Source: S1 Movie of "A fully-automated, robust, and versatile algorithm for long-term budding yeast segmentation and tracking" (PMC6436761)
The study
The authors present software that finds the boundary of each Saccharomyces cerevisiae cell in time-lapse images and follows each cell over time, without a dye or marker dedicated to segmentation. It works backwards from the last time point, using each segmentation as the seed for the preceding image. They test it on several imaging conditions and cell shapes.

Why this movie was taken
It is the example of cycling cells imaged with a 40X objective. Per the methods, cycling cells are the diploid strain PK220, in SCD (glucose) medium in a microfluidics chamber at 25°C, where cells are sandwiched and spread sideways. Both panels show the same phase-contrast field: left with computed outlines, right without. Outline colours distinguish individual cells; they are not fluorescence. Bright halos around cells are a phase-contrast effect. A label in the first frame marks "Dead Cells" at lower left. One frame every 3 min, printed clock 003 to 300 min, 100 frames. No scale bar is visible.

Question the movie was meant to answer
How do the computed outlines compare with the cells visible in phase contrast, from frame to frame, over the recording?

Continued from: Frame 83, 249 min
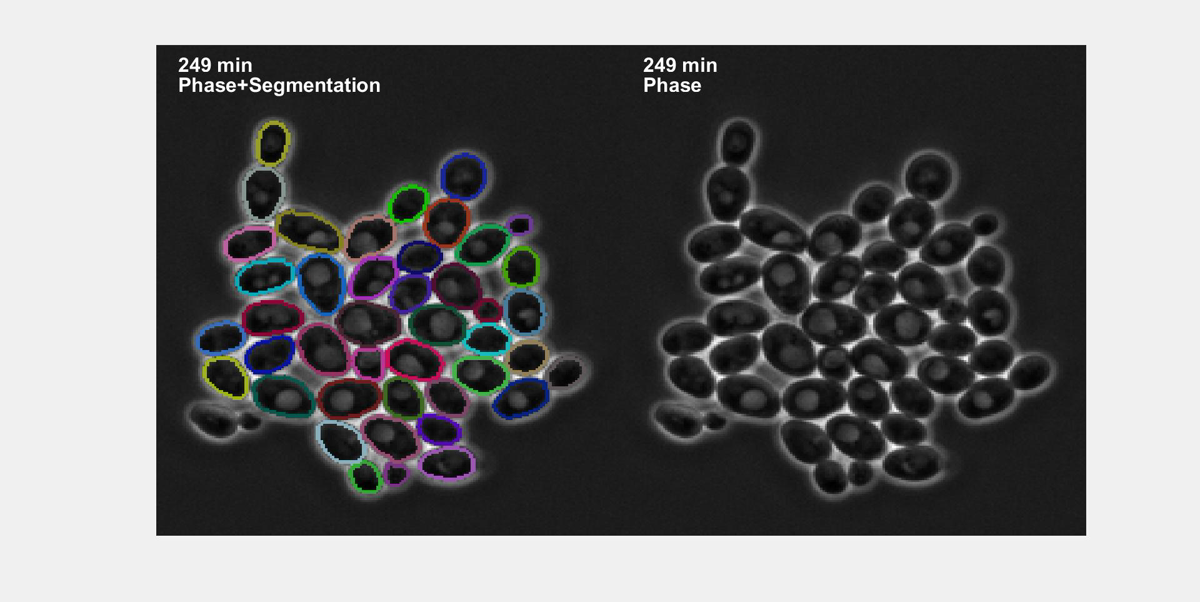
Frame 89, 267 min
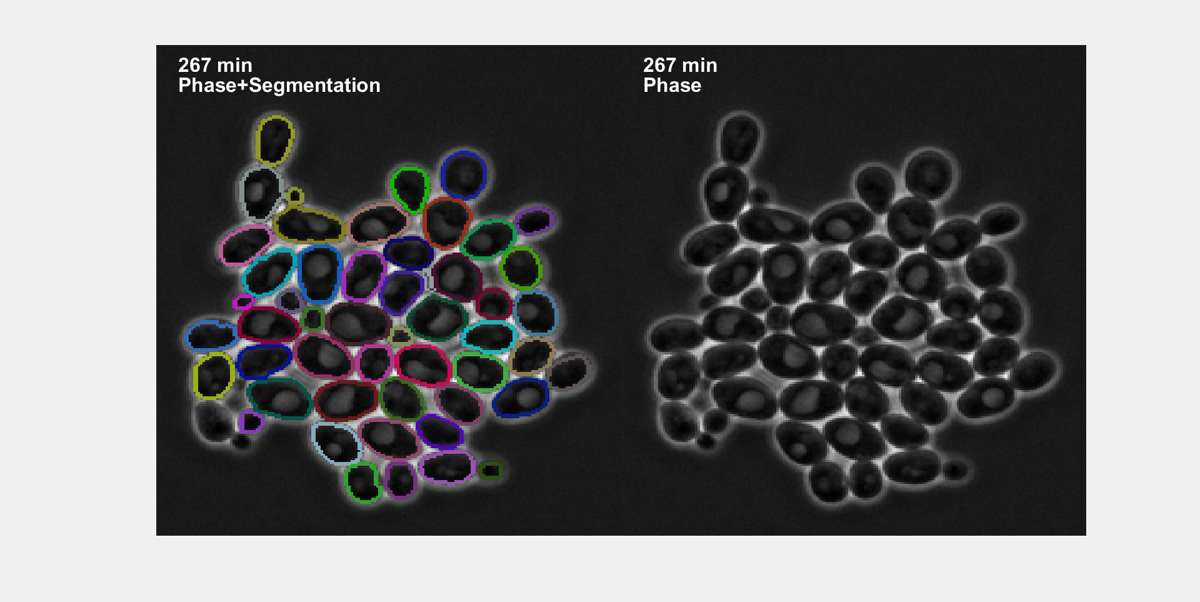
The older families probably enter a fourth round of budding, since new bodies appear roughly 80–90 min after the third-round wave began. Two emerge beside the large central-left cells at 255–258 min and enlarge. As they appear, the uppermost-left mother's vacuole sends a thin tail toward them, probably for inheritance, which suggests one is her bud. Another bud lies between the central cells at 261 min, and one appears beside the uppermost pair at 261–264 min. The last probably belongs to the elongated cell below that pair, as the uppermost cell already has a large bud. Meanwhile the upper-right bud lengthens from a small round body into an oval, so late third-round growth continues.

A bud also grows between the lower-left cells and the dead pair. The dead pair swings round mainly from 258 min without growing, probably pushed by its swelling neighbours.

The blur at the lowest right cell's pole was indeed a bud, outlined only at 258 min. Of two outlines new at 267 min, the narrow sliver between central cells encloses no clear body, so it may be a fitting error. The first outline of the bud by the dead pair overlaps the dead bud's edge at 255–258 min, but the two are cleanly separated by 267 min.

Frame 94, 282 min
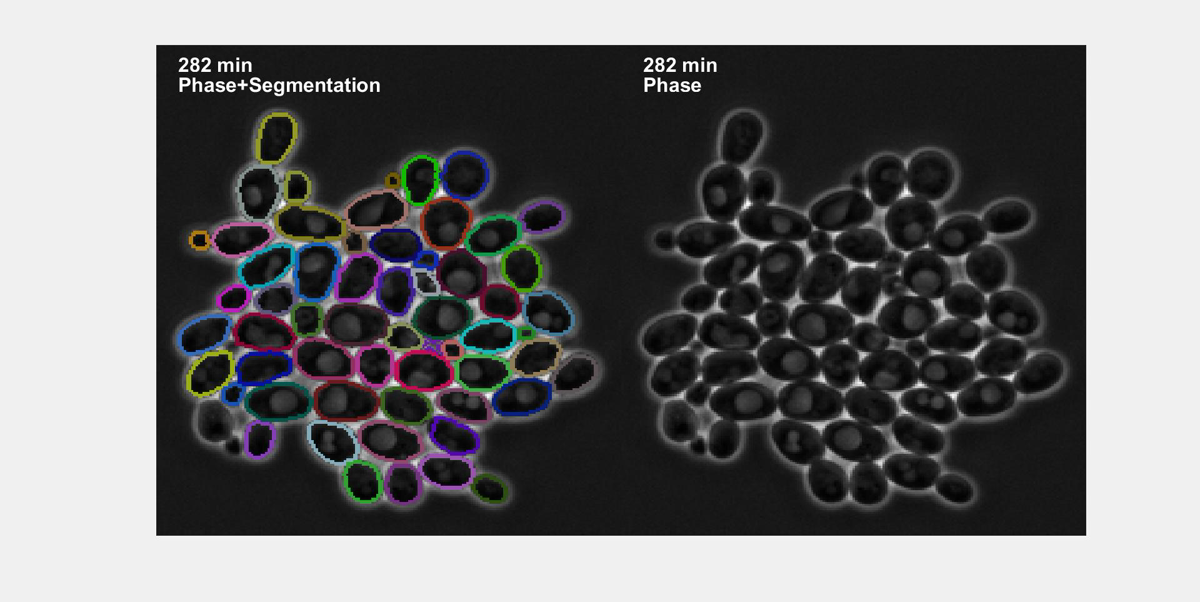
The fourth budding round now spreads through the colony. Eight small outlines are added in 15 min, most around bodies that appear or enlarge. The clearest new bud forms at the outer pole of a left-edge cell, faint at 273 min and rounded by 282 min, with no other likely mother. Another appears beside one of the upper-right cells by 279 min. Those in interior junctions remain of uncertain parentage. Established buds keep receiving growth: the one beside the uppermost pair, the one at the lowest right cell and the one next to the dead pair all become ovals, while the dead pair does not grow.

Several vacuoles stretch or split into lobes, probably continuing remodelling around budding.

Outlines again follow detection: the left-edge bud gains one at 276 min and the upper-right bud at 282 min. The narrow central outline widens around a dim body, so it was probably a squeezed bud rather than the fitting error suggested earlier. The irregular outline new at 282 min, in a lower central junction, encloses no clear cell yet.

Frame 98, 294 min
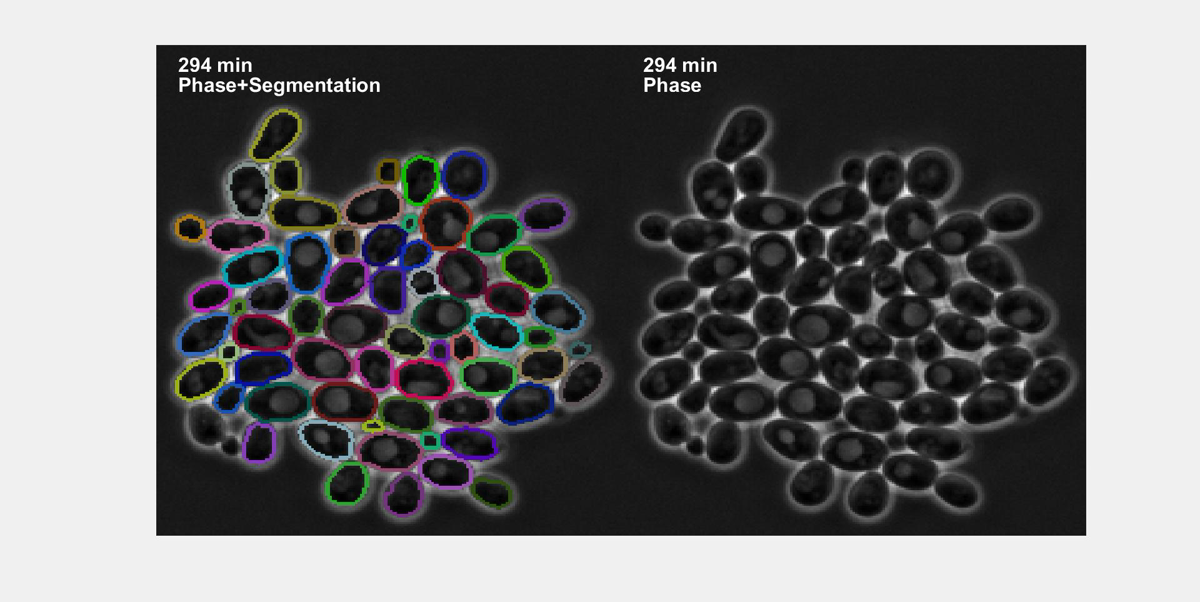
The fourth budding round continues, with secretion filling the buds already started while more begin in the colony's crowded junctions. The left-edge bud, the upper-right bud and the bud beside the uppermost pair all widen, while most large bodies barely change. This growth probably pushes neighbours apart and into new orientations: the two lowest touching cells separate by 294 min, a lower cell tips from oblique to nearly flat, and an upper central cell turns by nearly 50° between 291 and 294 min.

The vacuole of the uppermost bud's mother divides into lobes by 285 min and stays lobed, while a lower-left cell's two lobes become one, probably fission and fusion respectively, though focus could contribute.

Six more small outlines appear. Those between the left-edge cells and beside the tipping lower cell surround growing bodies; a narrow one in a lower central junction, new at 291 min, encloses only a dim body at 294 min and remains doubtful. The irregular outline that seemed empty at 282 min tightens around a dim body by 291 min that is distinct by 294 min, so it was probably an early bud. A small bud at the outermost lower-right cell is visible at 294 min but unoutlined. The dead pair does not grow.

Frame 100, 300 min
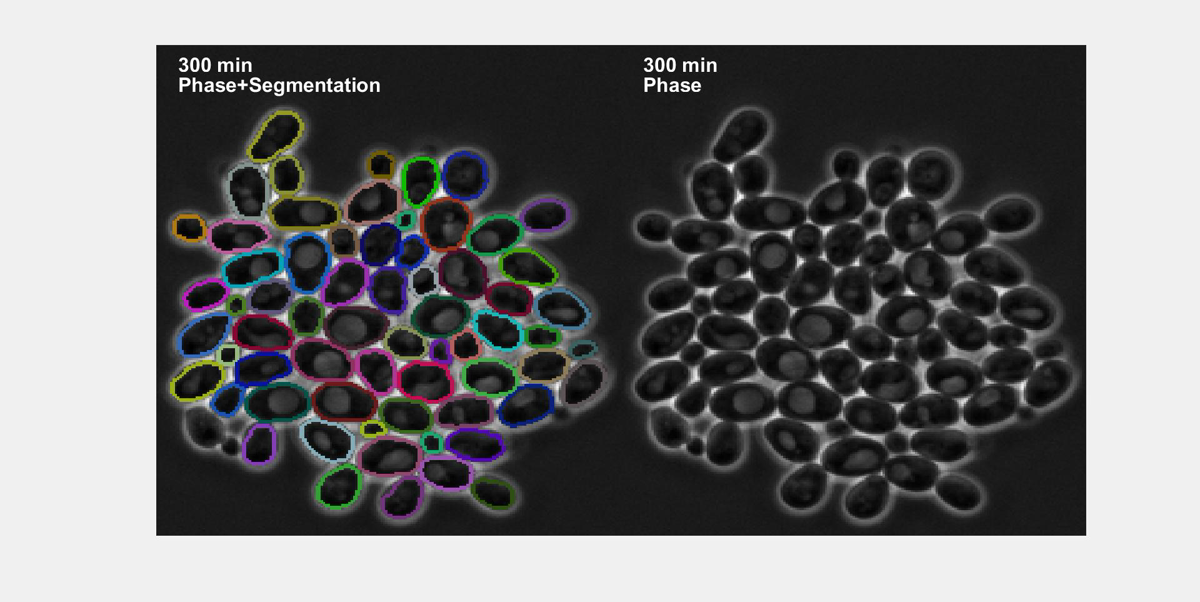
The colony ends the recording still in its fourth budding round, with secretion filling existing buds and no new outlines added in these six minutes. The bud beside the uppermost-right cells widens and shifts outward. An upper-right cell tips flatter by 297 min, and one of the lowest cells slides outward, probably pushed by growing neighbours. The doubtful narrow outline in the lower central junction now surrounds a small dark body, so it is probably a bud.

A lower central cell's round vacuole becomes a large oval at 297 min and stays oval, probably remodelling, though tilt or focus could contribute.

About 65 outlined living bodies, buds included, descend from eight or nine at the start, a doubling time near 100 min. That exceeds the roughly 80 min between one mother's buds, as expected if daughters delay.

Most outlines follow visible edges, but one of the lowest cells has an outline that cuts inside its free side. At least three faint outer bodies, probably new buds, remain unoutlined: one at a lower-right cell, one on the uppermost-right pair and one beside the uppermost bud's mother. Because tracking runs backward from here, cells not seeded now, including the unchanged dead pair, probably have no track to follow back.

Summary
Diploid yeast on glucose divide by directing new wall and membrane into one bud at a time, while the budded mother's own body enlarges little. Unbudded cells do grow: the lowest cell gains about a fifth in outlined area from 3 to 27 min, before it buds, whereas two budded mothers gain about 1%. In other work, G1 cyclin–Cdk activity sets bud timing, and septum digestion frees the daughter. Phase contrast shows neither nuclei nor cytokinesis, so cycle stages are inferred.

At 3 min the cluster has eight or nine living bodies at mixed stages. First buds enlarge through 69 min. The older pairs rebud around 90–105 min and the younger ones around 111–153 min, with mothers budding before or together with their daughters. Third-round budding starts around 168 min and is dense by 207 min. A probable fourth round spreads from about 255 min, leaving about 65 outlined bodies at 300 min. The apparent doubling time is near 100 min, against roughly 80 min between one mother's successive buds.

Growing neighbours probably push and turn cells: a right-edge pair turns about 80° between 222 and 249 min, and the dead pair rotates after 258 min but never grows. Vacuoles repeatedly elongate, split into lobes and round up. At least two send a thin tail toward a young bud (132–141 and 255–258 min), probably for inheritance.

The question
The movie answers this clearly for established cells and partly for young buds. Outlines expand with growing buds and mostly stay separate between touching neighbours, even in the crowded colony at 267 and 300 min. Local errors occur: outlines of lowest cells dip inside their edges at 27–30 and 294–300 min, one small outline shrinks at 207 min, and a new bud's outline overlaps the dead bud at 255–258 min. Two upper-right cells change label at 192 min, a break in identity rather than shape.

The main discrepancy is at bud emergence. Buds are often visible before being outlined, or their tip is included in the mother's outline, as on the right-hand cell at 3–12 min. At 207 min the uppermost and lower-right buds lack outlines, and at least three faint outer bodies lack them at 300 min. The dead pair is never outlined. These are visual judgements; without manual outlines, accuracy cannot be quantified.

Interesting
First, daughters lag their mothers by varying amounts: about 3–12 min in the older families, almost none in the lower central one (both near 117 min), but about 20 min in the upper-right and lowest families. The upper-right daughter is small when its mother rebuds, but the lowest daughter is about as large as the lower central one, so size alone does not explain the lag. In other work, daughter-specific Ace2 and Ash1 delay daughters relative to mothers of the same size (PMC2756959). Confidence is moderate, since separation is unseen and area is only projected; measure volume at cytokinesis with a septin marker and a Whi5 reporter.

Second, several founding mothers end with large, round vacuoles, whereas many of their young progeny show small or indistinct ones. Vacuole enlargement with cell size or successive divisions could explain this, as could focus. Confidence in the difference is moderate, in the cause low; label the vacuole membrane, take z-stacks and compare by lineage and cell volume.

Third, all six first-generation daughters place their own first bud at the outer pole, as in the right-hand daughter at 99–102 min and the upper-right one at about 132 min, whereas the uppermost-left mother probably rebuds near its old junction. Diploid daughters elsewhere usually bud at the pole distal to the division site, guided by Bud8 and Rga1 (PMC3577668), and outward budding may ease crowding. Confidence is good for the position and moderate for the cause; stain bud scars and compare *bud8* and *rga1* mutants.

